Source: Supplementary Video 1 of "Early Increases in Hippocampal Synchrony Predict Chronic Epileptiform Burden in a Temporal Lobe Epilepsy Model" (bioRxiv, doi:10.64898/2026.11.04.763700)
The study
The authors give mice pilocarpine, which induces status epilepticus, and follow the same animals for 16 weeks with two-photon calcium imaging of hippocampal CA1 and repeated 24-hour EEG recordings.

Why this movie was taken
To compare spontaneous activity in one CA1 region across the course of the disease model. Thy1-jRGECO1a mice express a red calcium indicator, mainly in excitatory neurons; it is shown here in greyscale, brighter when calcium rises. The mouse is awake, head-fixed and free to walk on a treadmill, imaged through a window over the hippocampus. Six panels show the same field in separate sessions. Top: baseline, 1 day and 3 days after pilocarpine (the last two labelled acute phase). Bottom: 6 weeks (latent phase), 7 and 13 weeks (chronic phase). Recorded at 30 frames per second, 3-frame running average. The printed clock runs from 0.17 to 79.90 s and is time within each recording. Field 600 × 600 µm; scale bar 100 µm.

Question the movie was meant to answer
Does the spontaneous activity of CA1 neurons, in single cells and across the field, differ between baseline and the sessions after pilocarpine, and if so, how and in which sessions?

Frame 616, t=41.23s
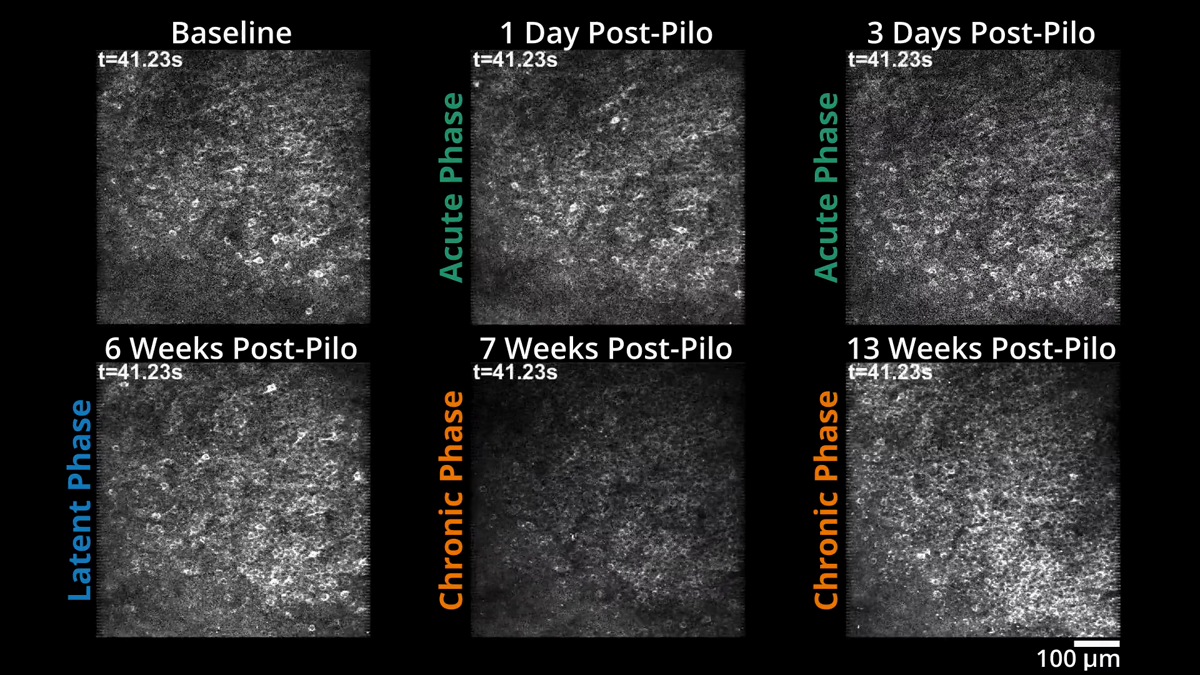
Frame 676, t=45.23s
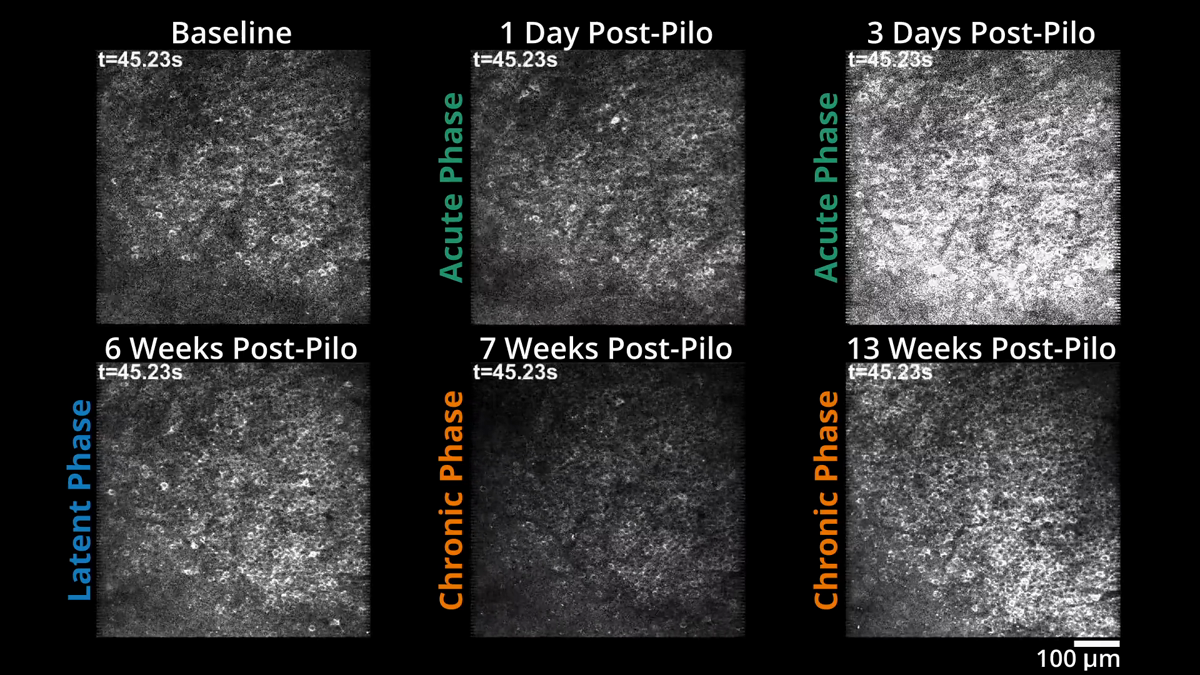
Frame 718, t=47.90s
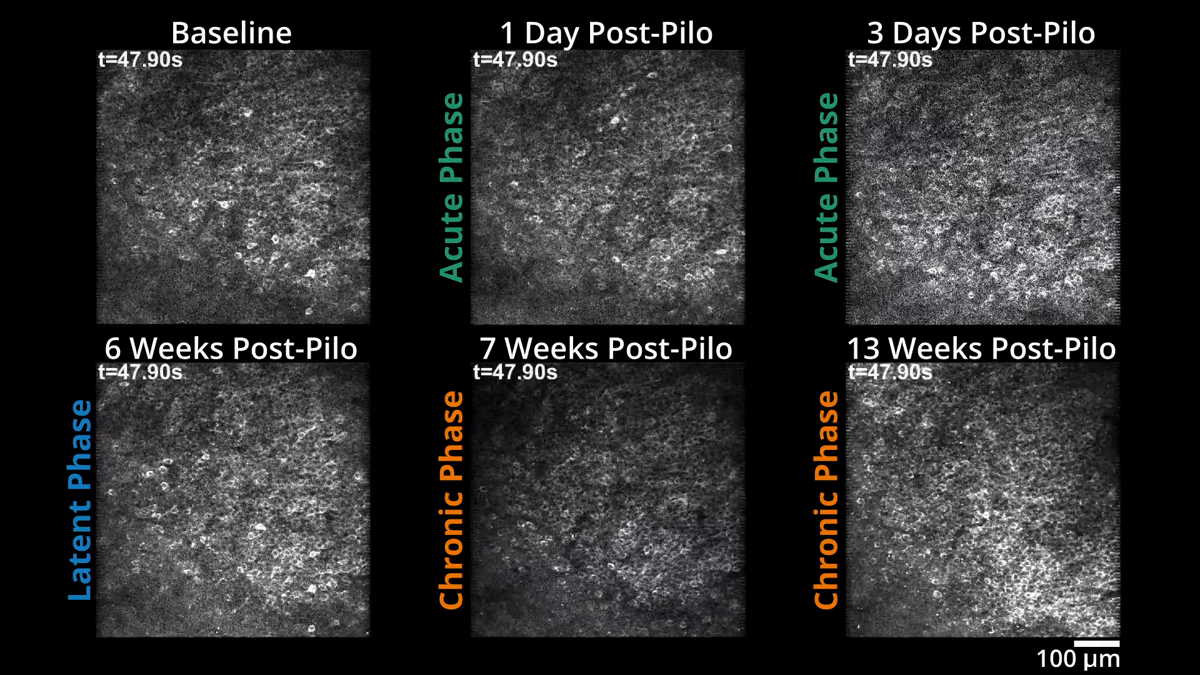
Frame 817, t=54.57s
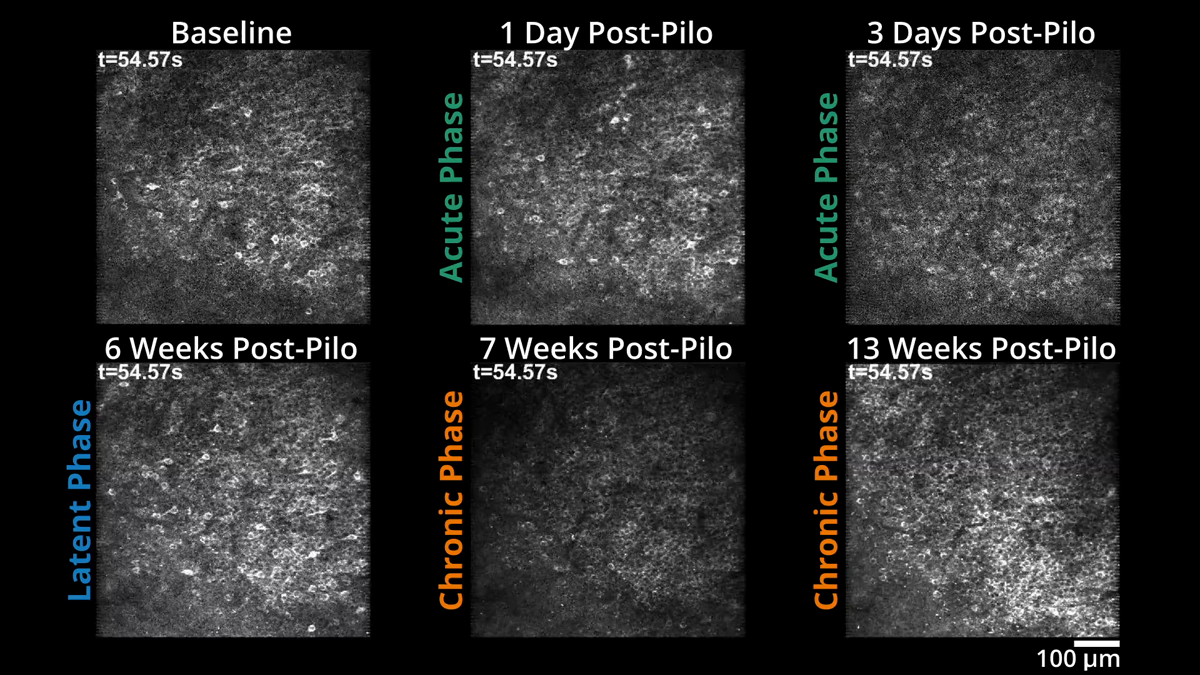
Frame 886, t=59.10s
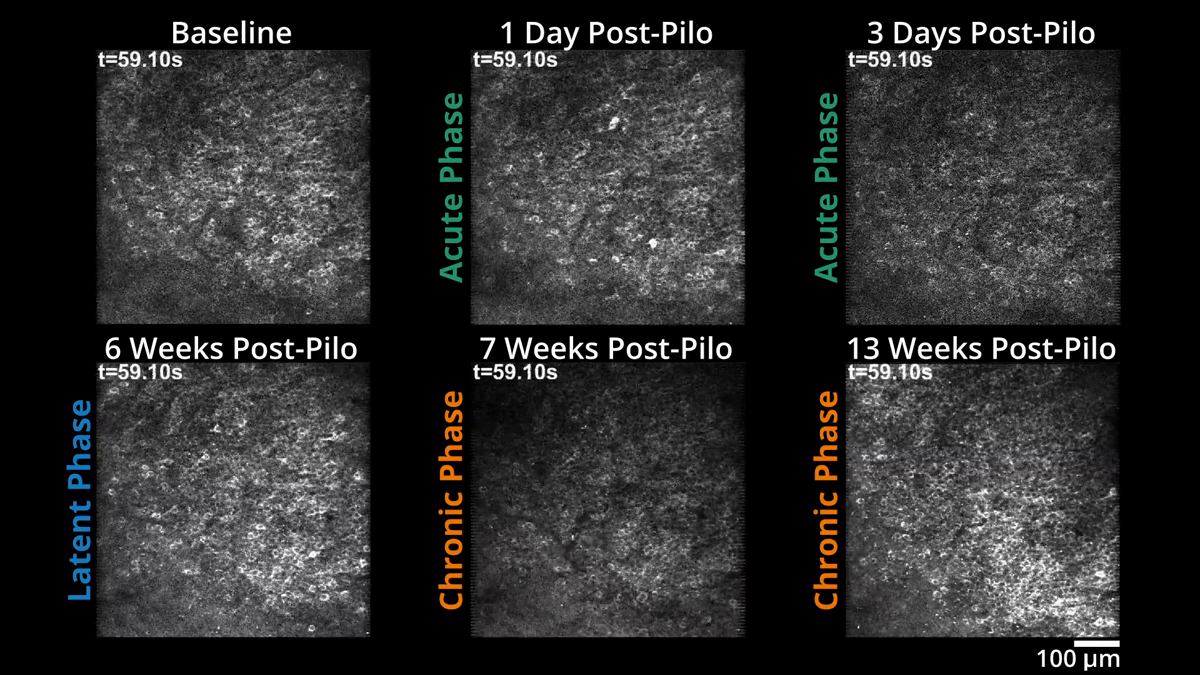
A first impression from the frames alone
The longest pause is close to two burst cycles, with a possible failed burst at the missing beat. Seen and timed in the notes: full bursts from 28.30 s onward come about 4.3, 4.5, 4.4 and 4.6 s apart. A gap of about 8.9 s follows, ending at 54.97 s, and the next interval is 4.4 s. Half of 8.9 s is about 4.4 s. The notes place isolated firing from about 50.6 s, near the moment a burst at the prevailing interval would have fallen. Inference: a slow drive may have kept its phase while the layer failed to ignite once. That differs from a pure recovery process, which has no reason to wait a whole extra cycle. With one skipped beat and other intervals of 3.2 to 6.3 s, coincidence is quite possible.

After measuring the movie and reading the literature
One long pause between bursts, no proven skipped beat
Seven weeks after pilocarpine, one pause between field-wide bursts of CA1 cells lasted twice the usual interval and contained scattered single-cell firing, but the burst timing in the rest of this one session does not show a hidden clock that skipped a beat.

The tests that would settle this could not be run: no longer raw recordings, running speed or CA3/LFP signal came with the movie. Of those that could, the whole-session clock test came out against the skipped-beat idea.

At 7 weeks after pilocarpine the CA1 field flashes as a whole every few seconds. The first reader saw one pause of 8.9 s, twice the usual spacing, with scattered firing in its middle, and proposed that a slow drive kept time while CA1 failed to ignite once.

The pause is there, in 1 of 16 intervals. Onsets from 28.0 to 45.8 s are 4.34-4.53 s apart; the next comes 8.90 s later, two cycles. Seventeen cells fire between 50.5 and 52.7 s, twelve starting within about 0.6 s after the expected beat. The paper's raster shows the same pause and spikes.

Two things were missed. A class of small field-wide bursts exists, and one falls inside the pause at 47.6 s, so the event-free gap is 7.3 s. And scattered firing also fills 7 of the 15 other pauses. The 50.7 s episode is the strongest, yet 14% of quiet windows hold as much activity as the window at the expected beat.

No single period beats shuffled intervals (p=0.67). The first five onsets and the last are off the 4.45 s grid. With Fig 2c added, 27 intervals run continuously from 3.2 to 6.6 s, then 8.1 and 8.9 s; only 14 of 27 lie near a whole multiple of 4.45 s, and one skewed distribution fits about as well as doubled intervals. Of three long gaps, including one in the 10-week movie, only this one is two cycles.

Measurements on the other side: 11 consecutive onsets from 23.5 to 73 s lie on one grid (p=0.03, after the fact), and the episode carries a background rise of 3.4%, above six other single-cell episodes. That rise lacks the pattern of a full or small burst and follows an apparent encoder refresh. Against my own account, bursts were not larger after longer waits, so recovery is inferred, not shown.

Irregular bursting with an occasional long wait is the simplest account (about 0.65). A bout of walking or arousal is possible and untested. The nearest work I opened, PMC11313217, describes stochastic discharge timing in slices. The paper plots the pause (Fig 2c, Supp Fig 2); I found no interval analysis in the passages searched, but Figs 4-6 and other supplementary figures were not opened. One pause in one session cannot establish a skipped beat.

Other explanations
1. Phase-keeping drive with one failed ignition (the first reader's), about 0.15. FOR: ratio 2.00; the 11-onset on-grid run (p=0.03); the largest sparse episode just after the predicted time; a background rise of 1.45 grey levels (3.4%) against 0.1-1.1% in six other single-cell episodes. AGAINST: no clock over the session (p=0.67); only 1 of 2 long gaps in the session is double; 17 cells (the paper counts 574 neurons in what appears to be this recording) starting over 1.5 s; the rise matches neither a full nor a small burst in pattern (r=0.19, 0.22), whereas the tiny burst at 60.8 s, a positive control, rises more (2.7) and matches better (0.50, 0.56). Residual light of active cells and the encoder step may contribute.
2. Brief running or arousal that suppresses bursts, with staggered single-cell firing, about 0.15. FOR: staggered firing; 10 of 17 cells also active in other pauses. AGAINST: no image shift; sparse firing also in 7 of 15 other pauses. Needs the treadmill speed, which is not supplied.
3. Imaging or encoding artefact, below 0.03 for the pause and the firing (both in the raster); cannot be excluded for the faint background rise.

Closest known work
Nearest opened: PMC11313217 (passages), rat slices in 4-AP: intervals between short epileptiform discharges compared with threshold models; emphasises stochastic generation. Same: irregular brief discharges. Differs: slice; no skipped-beat claim in the passages read. What is left as new here: only the single two-cycle pause with scattered firing in vivo, already plotted by the authors.
PMC10615848 (opened in passages): GABA waves pace interictal discharges in slices, 2-4 s intervals in one preparation. Same: an internal pacing process at this timescale. Differs: slice; no failed beats in the passages read.
PMC9037954 (opened in passages): return maps of intervals in human hippocampal slices; interictal-like events irregular, faster ones periodic. Same question, different preparation.
PMC13345148 (opened in passages): CA1 two-photon imaging on a treadmill, hypersynchronous events defined during immobility. Relevant to the behaviour rival; different model; no interval analysis in the passages read.
PMC6005638 (abstract only): Epileptor-2 model of interictal discharges.

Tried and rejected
Global clock (scan 3.5-6 s): p=0.67. Doubled-interval component: p=0.08, neither shown nor excluded. Small bursts as delaying events: 1 of 7 intervals containing one is near double. Larger bursts after longer recovery: opposite sign, confounded. Image shift as cause: none seen. 3-day panel as a second case: irregular, CV 0.5-0.95, event count depends on threshold. Lag-1 interval correlation -0.02; a clock with independent jitter predicts a clearly negative value (inference). Search for missed or skipped discharges: no direct match among the titles and abstracts returned. Not run for lack of data or calls: tests in other mice, running speed, LFP, remaining figures.

